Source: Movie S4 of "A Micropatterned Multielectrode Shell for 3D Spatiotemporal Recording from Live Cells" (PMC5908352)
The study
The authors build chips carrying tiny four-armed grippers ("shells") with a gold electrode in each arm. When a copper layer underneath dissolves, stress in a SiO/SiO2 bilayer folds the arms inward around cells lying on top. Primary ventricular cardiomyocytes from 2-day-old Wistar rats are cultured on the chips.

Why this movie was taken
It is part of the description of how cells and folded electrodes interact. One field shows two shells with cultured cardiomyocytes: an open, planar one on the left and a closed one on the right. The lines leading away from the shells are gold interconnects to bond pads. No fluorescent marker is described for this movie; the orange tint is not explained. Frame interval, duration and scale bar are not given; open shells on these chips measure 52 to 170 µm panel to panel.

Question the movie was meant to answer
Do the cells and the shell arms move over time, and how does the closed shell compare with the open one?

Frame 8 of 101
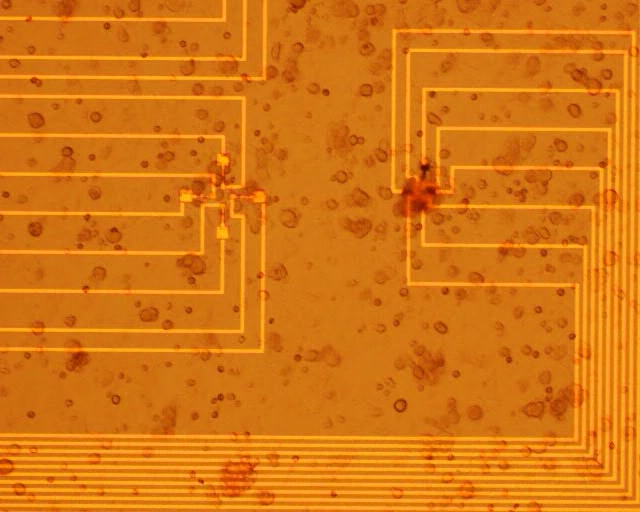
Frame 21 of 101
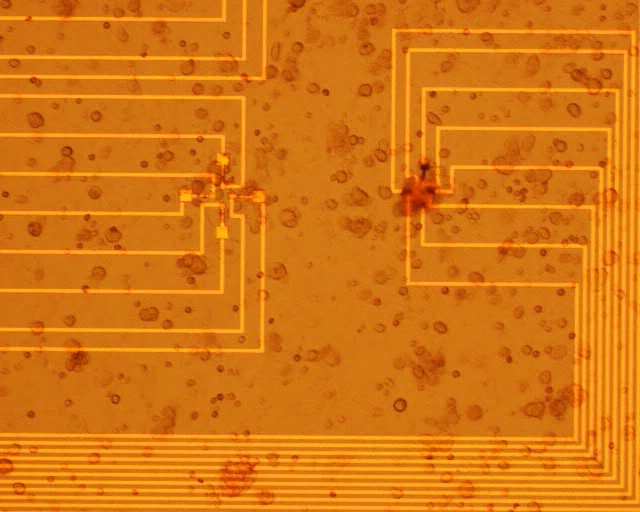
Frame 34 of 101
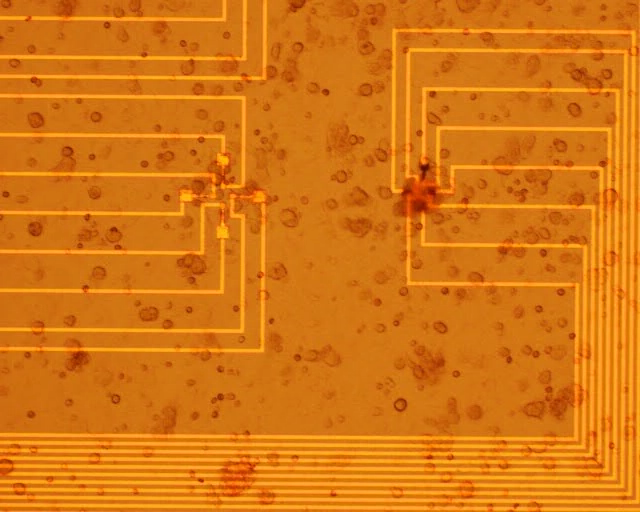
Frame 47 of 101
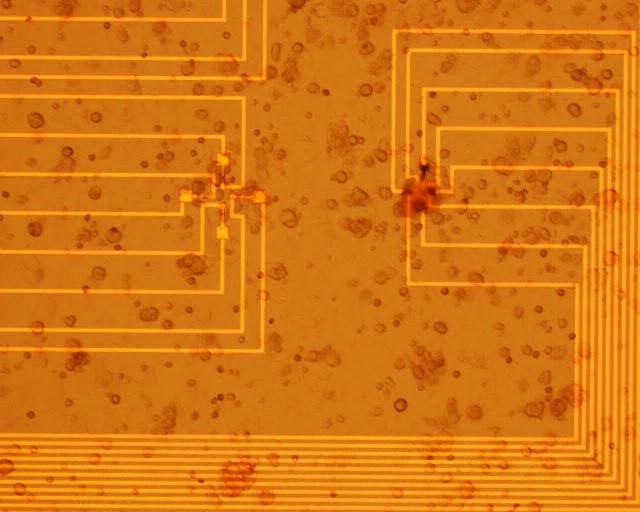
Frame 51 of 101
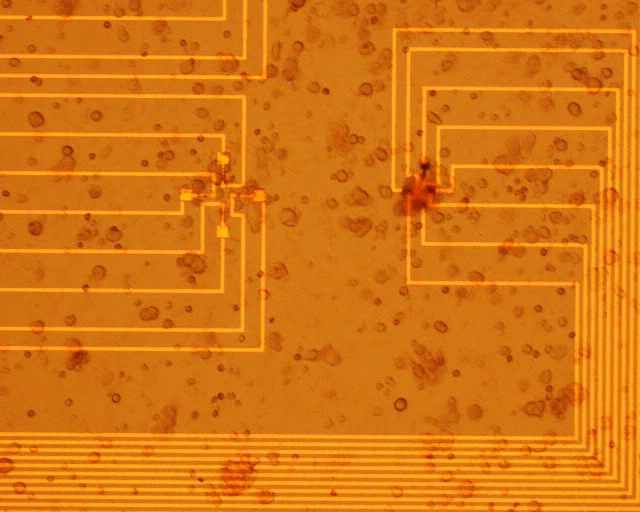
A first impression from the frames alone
A folded electrode shell works as an unplanned force gauge for the surrounding heart-cell culture. Seen: the closed shell's arms flex and return about fourteen times in step with scattered cells, while the open shell's flat pads stay still among cells that also move. The arm opposite the separate one travels about a fortieth of the open-shell span. Using the background's 52-170 um range, that is roughly 1.3-4.3 um, but which shell size this is remains unknown. Known: bilayer arms bend elastically under load. Inference: displacement multiplied by arm stiffness would give contractile force at the same place and time as the electrode signal, which the background presents only as electrical recording. Adhesion and stiffness are not shown.

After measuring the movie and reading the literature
Folded electrode arms sway with beating heart cells
In the one closed electrode cage filmed, the main arm twitches about 2 micrometres with each heartbeat, as the authors already noted; the one flat cage stays still, but so do the cells on it, and whether the arms can measure force is untested.

The tests that would establish a force gauge (stiffness calibration, voltage recorded during motion, blocked contraction, an empty closed shell) cannot be run on these files. What follows rests on one closed and one open shell in one movie of newborn rat heart cells.

The arm movement is real. The picture shakes by up to about a pixel, but the shake is shared by all wiring and unrelated to the arm. After correction, the lower arm of the closed shell makes 14 strokes of about 1.7 pixels, within one frame of cells far from the shell (r = 0.94). Other arms shift 0.3-0.6 pixel, with colour channels disagreeing on the smaller values. The pattern leans up and left, so even squeezing by a captured cell is not shown; tugging by neighbours remains possible. Fig. 2b and the 5 um wires suggest about 1.35 um per pixel, so a stroke of about 2.3 um (inferred). Tilt or reflection may inflate it.

The contrast with the open shell needs correcting. Its pads are still to about 0.03 pixel, but 0 of 11 tracked points on and close to it follow the beat, whereas all 1,828 comparison discs held a moving cell. A pixel test ranks it below all 905 comparison discs, although a cruder box test did not single it out. Most tracked points just outside move. So the still pads do not show that flat pads resist beating cells. Whether those cells are quiescent, dead or held by the film is unknown.

The paper already reports that electrodes moved with each contraction and takes this as tight contact. I found no measurement of it and no force readout in the passages and Figs 1-4 and 6; Fig. 5, a circuit model, was not viewed.

The force idea is weak here. From the supplement's hinge dimensions I estimate roughly 1 mN/m, so 2.3 um needs only a few nN, an uncalibrated figure for a modelled shell. Kilopascal contraction stresses imply far larger cell forces, by inference. The arm would follow nearly unloaded, and displacement times stiffness would give load on the arm, not contractile force.

The nearest opened papers already combine deflection and electrical readouts: electrode-bearing cantilevers under neonatal rat heart cells (PMC7231360), and soft pillar electrodes in human heart tissue (PMC10285507). No other movie could repeat the measurement. I judge this a modest new case of a known kind, built on an observation the authors reported.

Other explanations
1. Stage jitter or vibration: real, but global, removed and uncorrelated with the arm. Under 2% as the cause.
2. Apparent shift from tilt, focus or changing reflection of a bent panel. For: the shell is blurred, the upper pad darkens at systole, and red and green shifts differ. Against: the lower arm's shift has the same direction in both channels. About 40% that it contributes to the measured size; it does not remove the beat-locked motion.
3. The surrounding sheet, not captured cells, drags the arms. For: up-left lean of the vectors, and about half the field's patches beat. Against: the main stroke exceeds the cell motions (99th percentile 0.76 px). About 35%; a test would need to see the captured cells, which this movie does not resolve.
4. Fluid motion from the beating sheet: no test available; about 5%.
5. Why the open shell is still: cells on it may be quiescent, dead, poorly attached or held by the stiff film (0 of 11 points move). Not distinguishable here, so it is not a clean mechanical control.

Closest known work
Nearest for the observation: PMC5908352 (source; opened in passages, with supplement): same arm motion, qualitative.
Nearest for the force idea: PMC7231360 (opened in passages): neonatal rat cardiomyocytes on SU-8 cantilevers carrying gold electrodes, deflection and impedance read together; it cites the team's earlier cantilever-plus-microelectrode device. Differs: a cell layer on a cantilever, not a self-folded shell.
PMC10285507 (opened in passages): soft pillar electrodes bending about 22 um with heart tissue, force from microwires (0.004 N/m). Differs: 3D human tissue.
PMC11838751 (opened in passages): shell electrode array on beating cardiac organoids; electrical and calcium mapping, no arm-deflection force in passages read.
PMC9385157 (opened in passages): brain organoid shells citing the source.
PMC3357596 (opened in passages): traction stress.
PMC10130626 (abstract only).
Left as new: only the stroke measurement in one shell, the untested proposal for this shell, and the silent cells on one open shell.

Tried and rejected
Tracking 12-px tiles gave false 1-2.6 px motion along straight wires, so textured patches away from gold were used. Open-shell silence was retested without tracking. The whole-box pixel correlation was indecisive. In Movie S3 the mean brightness gave no clean beats, so its apparent motion (0.8-9 px depending on region) was not used. In Movie S1 late-frame arm positions vary by 0.3-2.0 px; with no stated time base this neither supports nor excludes beat-like motion without cells. No beat rate is claimed, as no frame interval is given.

